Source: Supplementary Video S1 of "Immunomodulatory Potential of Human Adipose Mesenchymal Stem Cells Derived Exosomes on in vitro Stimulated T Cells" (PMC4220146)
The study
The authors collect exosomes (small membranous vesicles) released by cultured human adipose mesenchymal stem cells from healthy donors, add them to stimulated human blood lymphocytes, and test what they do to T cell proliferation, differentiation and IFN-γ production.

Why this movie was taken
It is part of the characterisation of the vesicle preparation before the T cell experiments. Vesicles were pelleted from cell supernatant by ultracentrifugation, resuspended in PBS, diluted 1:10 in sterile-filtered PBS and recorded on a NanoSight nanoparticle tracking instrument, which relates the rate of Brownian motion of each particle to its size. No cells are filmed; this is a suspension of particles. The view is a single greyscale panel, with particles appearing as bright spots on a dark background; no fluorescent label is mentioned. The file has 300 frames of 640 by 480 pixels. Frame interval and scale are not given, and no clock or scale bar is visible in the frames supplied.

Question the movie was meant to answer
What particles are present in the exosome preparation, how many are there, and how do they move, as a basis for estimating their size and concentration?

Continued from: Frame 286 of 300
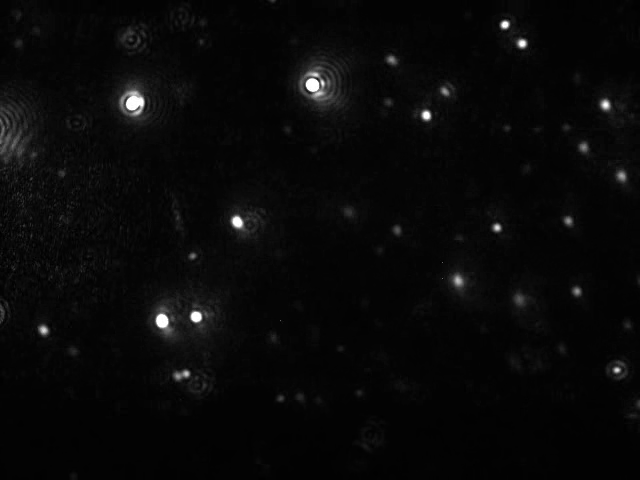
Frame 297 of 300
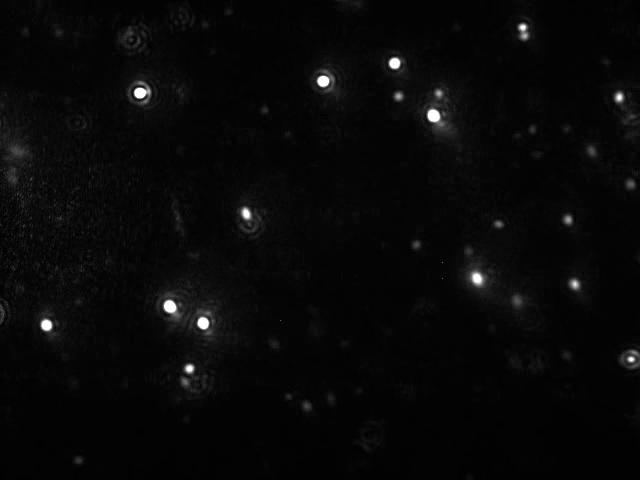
The vesicles keep meeting and parting by diffusion to the end, with one probable exception. At lower left, the two brightest close to about frame 293, rotate about each other and open again. Two dimmer ones below lie side by side, look like one spot at 288, then separate along a nearly perpendicular line with wider spacing. Crossing or brief contact fits better than a rigid dimer. An upper-right pair ends nearly touching, so its outcome is unknown. The haloed spot above centre shows no clear returning companion, leaving coalescence unexcluded.

The exception lies just right of it: the two-lobed particle becomes intense by 291, splits into two dim lobes at 296 and is bright and compact again at 297. Such reversals, with the lobes still together, fit a tumbling doublet better than a particle entering brighter illumination. The strong scatterer also brightens, dims and recovers.

Drift is at its clearest here: 28 of the particles followed end further right and 5 further left, a few right-hand ones barely shift and the fixed rings stay put. Overall, the suspension is dispersed and heterogeneous; sizing needs drift-corrected tracks, and tracking alone cannot identify exosomes.

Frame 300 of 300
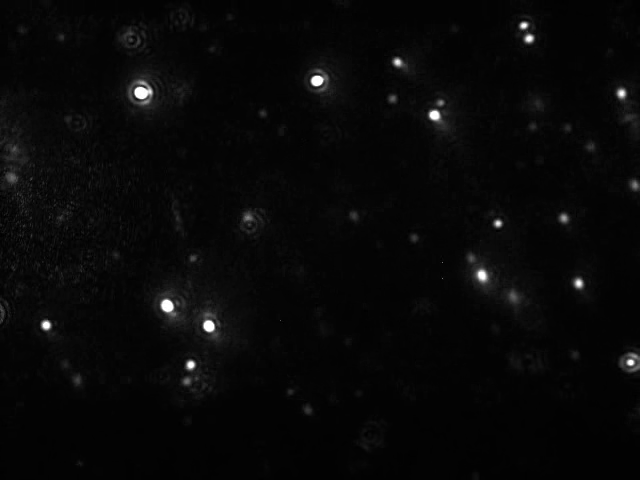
The vesicles are still diffusing independently as the recording ends, and the upper-right pair whose outcome I left unknown now answers it: the two open steadily from nearly touching to clearly separate while their axis tilts, so they were not rigidly joined. The two brightest at lower left also spread further apart, and the dimmer pair below stays resolved.

The vesicle left of centre stays bright to frame 299, then collapses to a faint smudge in one frame, exposing the fixed rings beneath it. It may have left the illuminated layer, or tumbling or interference may be responsible; earlier reappearances argue against bursting. A faint spot becomes detectable near the middle over the last two frames, probably arriving from another depth. The haloed spot above centre moves left and briefly elongates without resolving a companion, so coalescence remains untested.

Steps go both ways over these three frames, too few to judge flow.

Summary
Vesicles and other nanoparticles from human adipose mesenchymal stem cells diffuse in PBS, driven by water collisions rather than by motors or cells. From frame 1 the suspension is dispersed and heterogeneous, with a few intense scatterers among many faint ones. Neighbours step independently throughout. A weak rightward drift, about a seventh of a typical single-frame random step along the same axis, runs through the whole recording; it is strongest at 107–149, 250–267 and 286–297, weaker toward the left, and leaves the fixed rings in place.

Particles fade, vanish and reappear (frames 87–107, 186–191). Movement through the illuminated, focused layer probably explains the gradual changes. One strong scatterer, followed from frame 1 to 300, changes more than twofold in about a fifth of its single-frame steps, which is too abrupt for diffusion in depth and points to tumbling or interference.

Most close encounters I could resolve ended in separation: the upper-left pair by 34, the lower-left pair by 130, the lower-left trio by 267 and the upper-right pair by 300. One small particle above centre repeatedly shows two lobes with a turning axis (149–300) and is probably a lasting doublet or irregular aggregate. The haloed spot (280–300) is unresolved. There is no widespread clumping.

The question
The movie answers this partly. How the particles move is clearest: their mean squared displacement grows in proportion to time, as Brownian motion predicts, with a slow uneven drift added. Number is approximate: 50 to 65 mobile particles can be followed at once, but turnover, glare and fixed scatter bias any count, and concentration needs the sampled volume and the 1:10 dilution. Absolute size cannot be read, because frame interval and scale are missing. Relative size can: among longer tracks of brighter particles, diffusion rates span about threefold between the slow and fast tenths, more than chance gives for identical particles, so hydrodynamic diameters differ by perhaps up to that factor. Brightness does not predict diffusion. Identity is not answered: without a label, exosomes cannot be told from other vesicles, lipoproteins or protein aggregates.

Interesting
First, strongly flickering particles diffuse more slowly than steady ones, at about half the rate, whereas bright ones do not (whole movie). Larger, irregular particles that tumble would explain this and would alter the dose T cells receive. Confidence is moderate, because only long tracks were compared and interference could contribute. Depolarised scattering, spherical-bead controls and cryo-electron microscopy would test it.

Second, the two-lobed particle (149, 180, 232, 242, 264, 283, 296) diffuses among the slowest, as bound vesicles or an aggregate should. Confidence is moderate; optical distortion is not excluded. Electron microscopy of the pellet, and filtration or gentle dispersal before tracking, would show how common such particles are.

Third, most vesicles meet without visible attachment (130, 267, 300), which could reflect colloidal stability from surface charge or glycans. Confidence is moderate to low: many meetings may be crossings at different depths, and the haloed spot could be coalescence. Three-dimensional tracking, with changes in salt or removal of surface glycans, would help.

